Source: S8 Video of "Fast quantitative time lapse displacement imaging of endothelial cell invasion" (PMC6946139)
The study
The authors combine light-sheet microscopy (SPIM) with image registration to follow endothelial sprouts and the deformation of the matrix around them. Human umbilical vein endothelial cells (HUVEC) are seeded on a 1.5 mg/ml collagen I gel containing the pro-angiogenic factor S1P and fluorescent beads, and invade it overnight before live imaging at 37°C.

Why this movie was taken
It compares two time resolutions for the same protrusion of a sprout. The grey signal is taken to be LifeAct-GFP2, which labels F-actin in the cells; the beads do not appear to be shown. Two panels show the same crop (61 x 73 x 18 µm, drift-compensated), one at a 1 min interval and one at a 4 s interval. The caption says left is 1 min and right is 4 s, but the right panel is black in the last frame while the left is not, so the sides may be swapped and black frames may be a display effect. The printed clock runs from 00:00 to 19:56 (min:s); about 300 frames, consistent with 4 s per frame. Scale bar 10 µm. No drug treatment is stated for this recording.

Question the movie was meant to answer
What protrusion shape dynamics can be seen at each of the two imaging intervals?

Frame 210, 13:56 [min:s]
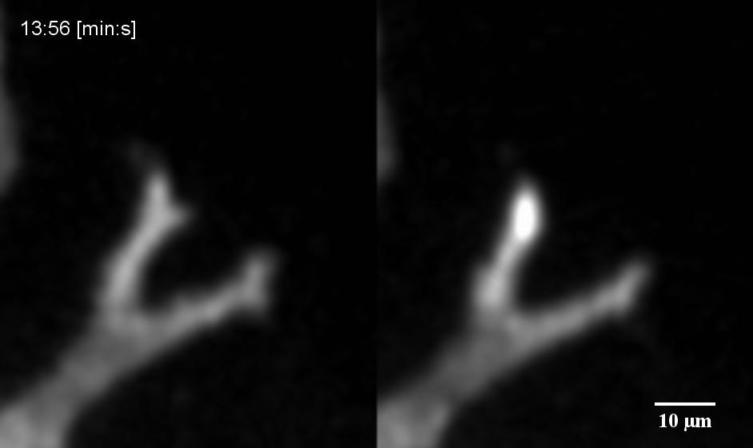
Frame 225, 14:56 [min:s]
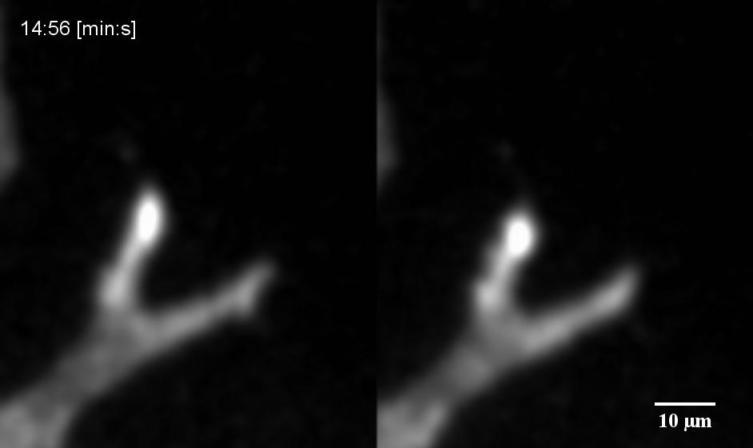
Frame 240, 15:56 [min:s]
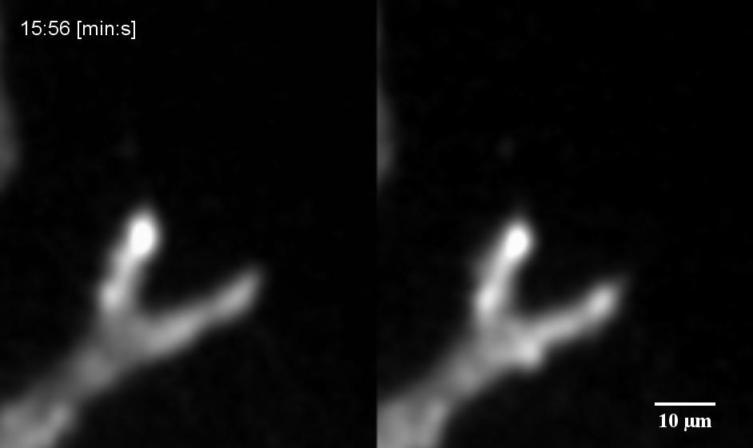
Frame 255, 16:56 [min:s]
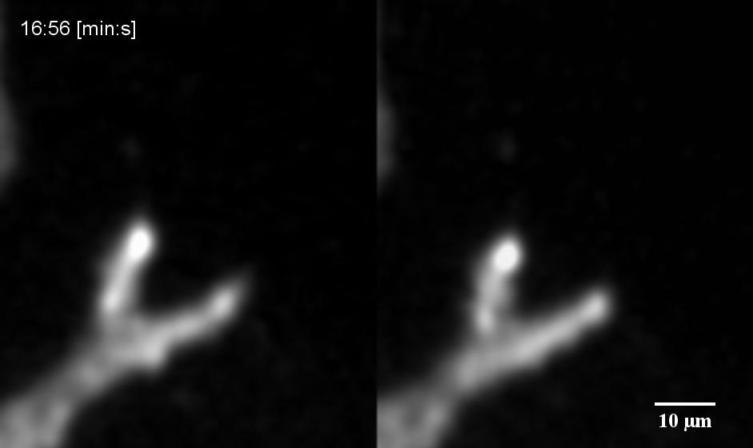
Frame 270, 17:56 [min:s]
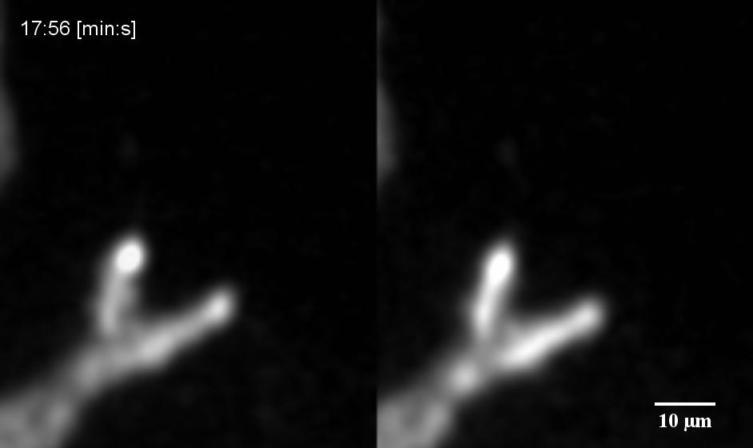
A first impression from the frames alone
Retracting longer branch leaves behind a discrete, persistent LifeAct-positive remnant. Seen: the faint wisp ahead of the longer branch stays in place as the dense tip pulls away. It becomes a separate spot by about 14:00 and is still detectable at 19:52, more than 5 min later, while the tip retreats many micrometres. Earlier notes found no bead there in the companion recording. Known: migrating cells can leave retraction fibres, migrasomes or torn adhesion-bearing fragments. Inference: the sprout tip probably shed or stayed tethered to an adhesive remnant in 3D collagen, which could mark the old path for later re-extension. The spot is dim, so an out-of-focus structure or very thin continuous fibre is possible.

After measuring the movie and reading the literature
Retracting vessel sprout leaves a piece behind
As one finger-like tip of a vessel-forming cell pulled back through collagen, a small labelled spot stayed where the tip had been for almost six minutes, until the recording ended, and later drifted in the same direction as the surrounding gel.

First, what could not be tested: there is no membrane or adhesion label, no z information, no later time, and one event in one sprout. Severing, adhesion and function are therefore open.

What is seen is solid. When the longer finger withdraws, part of its tip does not come along. A left lobe of the tip is drawn into a neck at frames 207-213 and is a separate spot by frame 214, 14:12, while the tip snaps back about 4.7 um in 48 s. The spot stands at more than twice the brightest control window in 82 of 84 frames up to 299, while the tip retreats another 11 um or so and the gap reaches about 19 um.

It is not fully discrete at first. Averaging reveals faint signal in the gap, about 1.4-1.8 grey levels above the flanks until frame 255, then near zero, then 0.85+-0.3 at the end. A thin tether probably persisted to about 17 min; whether it broke is undecided.

The companion movie S9 is the same recording with beads. Contrary to the first reader, a dim bead lies about 1 um away and was there from frame 1. It is not the source: 44 isolated beads give at most 2 grey levels in the cell channel, against about 10 for the spot. After about 17.5 min the spot drifts away from the cell, as do all six nearby beads and the authors' arrows at 19:56. But it drifts further (1.47 against 0.44-0.99 um), and its short steps correlate weakly with theirs (0.21-0.54). Attachment to the gel is plausible, not proved.

Within this sprout the count is 1 of 3 sites. A side spur withdrew and left nothing. The shorter branch has a fixed faint streak, but part of that signal predates the retraction, so I do not count it. No other movie gives an independent repeat.

The likeliest explanation is a retraction-fibre-like remnant. Debris hidden under the tip, or a structure in another plane, remains possible. Marking a path for re-extension is speculation: nothing regrew.

The paper describes the retraction and the pulling on the matrix; I found no mention of the remnant, and Fig 3 follows only the dense tip. Endothelial cells are known to leave retraction fibres and migrasomes on dishes, and retracted protrusions are known to leave such fibres. What remains new, after a limited search, is one timed example from an endothelial sprout tip in collagen. It is a new case of a known kind.

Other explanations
(1) Thread never severed, only too thin to resolve, or leaving the 18 um crop: a variant of the main explanation, about 50% of it; mid-gap signal to frame 255 supports it, near-zero signal at 256-285 speaks against, 0.85+-0.3 at the end leaves it open. (2) Debris or autofluorescence already there and uncovered by the tip: about 10%; the tip covers the place from frame 1, so presence beforehand cannot be checked; necking from the lobe speaks against. (3) Another cell or protrusion in a neighbouring plane: about 10%; cannot be excluded in a projection. (4) Bead bleed-through: about 2%; a dim bead lies within about 1 um, but 44 isolated beads, up to about five times brighter, have green excess mean 0.8, maximum 2.0, against 9.8. (5) Noise, drift or compression: below 1% (82 of 84 frames, also in S9). (6) Migrasome in the strict sense: untested.

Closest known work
Nearest opened: PMC12226421 (passages): HUVEC leave retraction fibres and migrasomes; same cell type, but on culture dishes, TSPAN4/WGA and electron microscopy. PMC11081009 (passages): retraction fibres are left by retracted protrusions such as lamellipodia or filopodia; same class, no endothelial sprout. PMC8910162 (passages): LifeAct-GFP HUVEC filopodia in 3D scaffolds; the passages found report no left-behind piece. Left as new: one timed example, at 4 s, from a sprout tip in 3D collagen with beads. PMC9950420, PMC8448080, PMC11473597 not opened, abstracts only: migrasome growth on retraction fibres; protrusions shedding vesicles; review.

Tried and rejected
Second remnant on the shorter branch: a spot at (336,258) is visible at frames 230-299, but signal there was already 9.2-9.5 in frames 49-96 and rises only gradually to 13.6, and the outer part of the streak is 4.8-5.4 from the start, about as bright as one nearby control; so not counted. Spur of the long branch: a visible protrusion (27 at frames 73-96) withdraws and leaves nothing (1.9-2.0 after frame 241), a counter-example. Strict co-motion with matrix: not supported at 20 s steps. Bead bleed-through rejected. First reader's 'no bead there' rejected. Pre-existing spot: untestable. S1 puncta set aside because of cytochalasin D; S2 no clear case.

